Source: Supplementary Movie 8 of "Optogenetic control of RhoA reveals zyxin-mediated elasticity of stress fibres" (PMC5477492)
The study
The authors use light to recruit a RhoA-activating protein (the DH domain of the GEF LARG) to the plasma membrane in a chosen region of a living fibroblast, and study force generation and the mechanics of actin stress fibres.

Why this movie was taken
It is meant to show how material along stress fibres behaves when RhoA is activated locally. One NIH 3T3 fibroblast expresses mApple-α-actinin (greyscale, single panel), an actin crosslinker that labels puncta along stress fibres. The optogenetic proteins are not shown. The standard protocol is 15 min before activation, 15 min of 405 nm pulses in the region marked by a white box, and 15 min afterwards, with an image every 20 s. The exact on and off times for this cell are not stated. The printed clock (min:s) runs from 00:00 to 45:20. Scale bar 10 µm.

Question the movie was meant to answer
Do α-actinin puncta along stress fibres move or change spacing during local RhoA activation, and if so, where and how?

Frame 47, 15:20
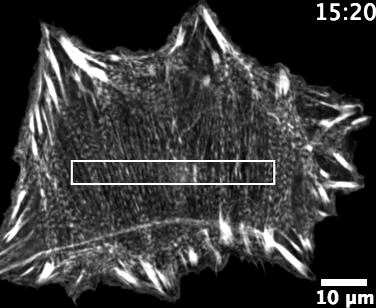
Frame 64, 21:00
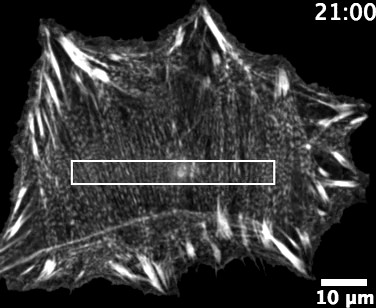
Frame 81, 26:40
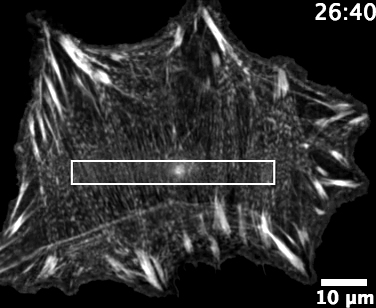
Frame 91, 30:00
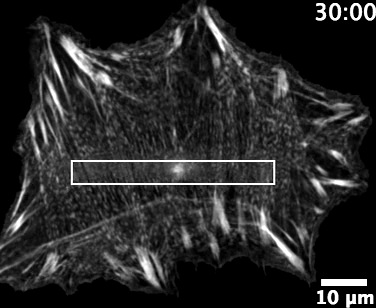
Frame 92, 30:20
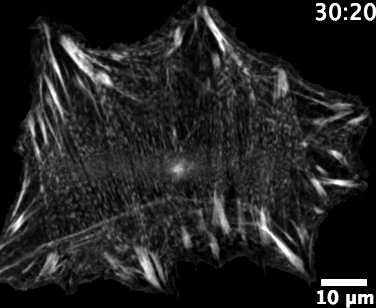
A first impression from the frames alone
Shortening across the band is mostly kept after the inflow has stopped. Seen: points that began about 9 µm apart come roughly 40–45% closer by 30:00 and separate by less than a tenth of their spacing after 36:00, although the haze fades and aligned fibres reappear. A purely elastic fibre should reopen when the extra myosin pull ends. Inference: sarcomere-like units in the band may have been lost, overlapped or re-crosslinked at a new length. Residual myosin activity or drift across the tracked points could also hold it.

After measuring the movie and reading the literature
Light-shortened stress fibres mostly stay short afterwards
In this one fibroblast, the stretch of stress fibre under a light-activated strip shrank to about half its length and regained at most about a fifth of the loss in the next 15 minutes, an incomplete recovery that the source paper already plots and models; the cause in this cell is untested.

What could not be tested comes first: no myosin or tension is visible in this cell, no inhibitor was added, and puncta cannot be counted reliably at this resolution. Why the band stays short is therefore inferred.

What is seen, in one cell, is clear. Stress fibres cross the lit band roughly at right angles. I followed fibre texture on both sides and measured the gap, which stage drift cannot change. For points 9-13 µm apart it fell to about half, continued to close for two to six minutes after light-off, and by 45:20 had regained little; across all spans median recovery was between -1 and 20% of the loss. The 20% span is the strongest result against full retention. Two methods agree and a known synthetic stretch was read correctly. The first reader's observation stands.

Recovery was incomplete in the 4 of 4 other movies measured, one cell each. A zyxin-tagged 3T3 cell and a zyxin-rescued cell regained roughly a quarter to three fifths, a myosin-labelled 3T3 cell 4-40% depending on the summary, and a zyxin-null cell nothing. The method can thus see re-opening. This wild-type cell behaved like the null, which sits badly with a mainly elastic fibre, but it is one cell.

The likeliest account is viscous loss of memory together with continued inward movement of the cell. Much of the shortening was supplied from outside, the lower margin kept moving in, and flank stretch was small and inconsistent between methods and spans. Loss of contractile units is possible: peaks per line fell from 5.5 to 3.2. But a squeezed copy of the early image gave 3.8-4.0 and noise gave a similar spacing, so this is undecided.

The paper already has the result. Figure 4d shows a weak-recovery group and the Supplementary Note states that the initial configuration is not reached, which is why the model contains a viscous element. Figure 4e-h could not be seen because the supplied image is blacked out there.

One narrow point remains. In 4 of 4 zyxin-positive cells, post-light return was mainly on one side. Since the paper follows features singly, some recoil may be sliding. Against this, the null cell shows similar one-way movement, two cells truly re-open, and the shift matches pre-light flow direction in 5 of 5 cells, so it may be ordinary flow. Re-plotting Figure 4d as two-sided gaps would decide it.

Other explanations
1. Contractile units lost, overlapped or re-crosslinked at a new length (first reader's inference), about 35%, not exclusive of the above; UNTESTED. Peaks per line 5.5 to 3.2 while length fell 60 to 32 px, spacing 9.0 to 7.6 px. Against use of this: a copy of frame 46 squeezed to 53% gives 3.8-4.0 peaks, noise gives 8.5 px spacing, flank spacings wander between 7.3 and 9.8 px, and autocorrelation found no stable period.
2. Residual myosin pull, about 20%: fits closing for 2-6 min after light-off. Against: fitted relaxation time is about 200 s in 3T3 and s4, s10, s12 are re-opening by 36:00-42:00. Myosin is not imaged here.
3. Ongoing whole-cell shortening cancels a small elastic re-opening, about 35% as contributor: pre-light closing 4.1 px per 15 min. Against it as sole cause: 27 px were lost; and s12 closed 11.4 px before light yet re-opened 10.2 px.
4. Tracking slip, drift or bleaching, under 10%: two methods and a synthetic control agree, but inner tracks are weak.

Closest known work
PMC5477492 (source; opened): nearest. Same incomplete recovery, in a population (n=41 from 4 cells) and in the model. It follows one feature at a time; I measured the two-sided gap. Left as new: only that gap measure and the one-sidedness noted under novel_case.
PMC8061695 (review; opened, passages): optogenetic RhoA shortening of epithelial junctions becomes permanent after a minimum activation time. Same principle, different structure.
Not opened, abstract only: PMC5309899, PMC9989885, PMC3749209, PMC11118565. PMID 21225702 (sarcomere flow and fusion in stress fibres) known only through the reviewer's remark.

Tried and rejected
Autocorrelation spacing: unstable. Peak counts: near the noise control. A check returned nothing; replaced by checks, which lack the round-trip filter. First tracks from frame 1 replaced by tracks seeded at 15:00. Two s12 landmarks failed (correlation 0.18 and 0.11). s8, captioned alpha-actinin, shows three light periods on an hr:min:sec clock; not measured. Dropped from the first report: '0-10% recovery' (one span gives 20%), the claim that flank strain was uniformly small and elastic, and the claim that one-sidedness belongs to zyxin-positive cells.

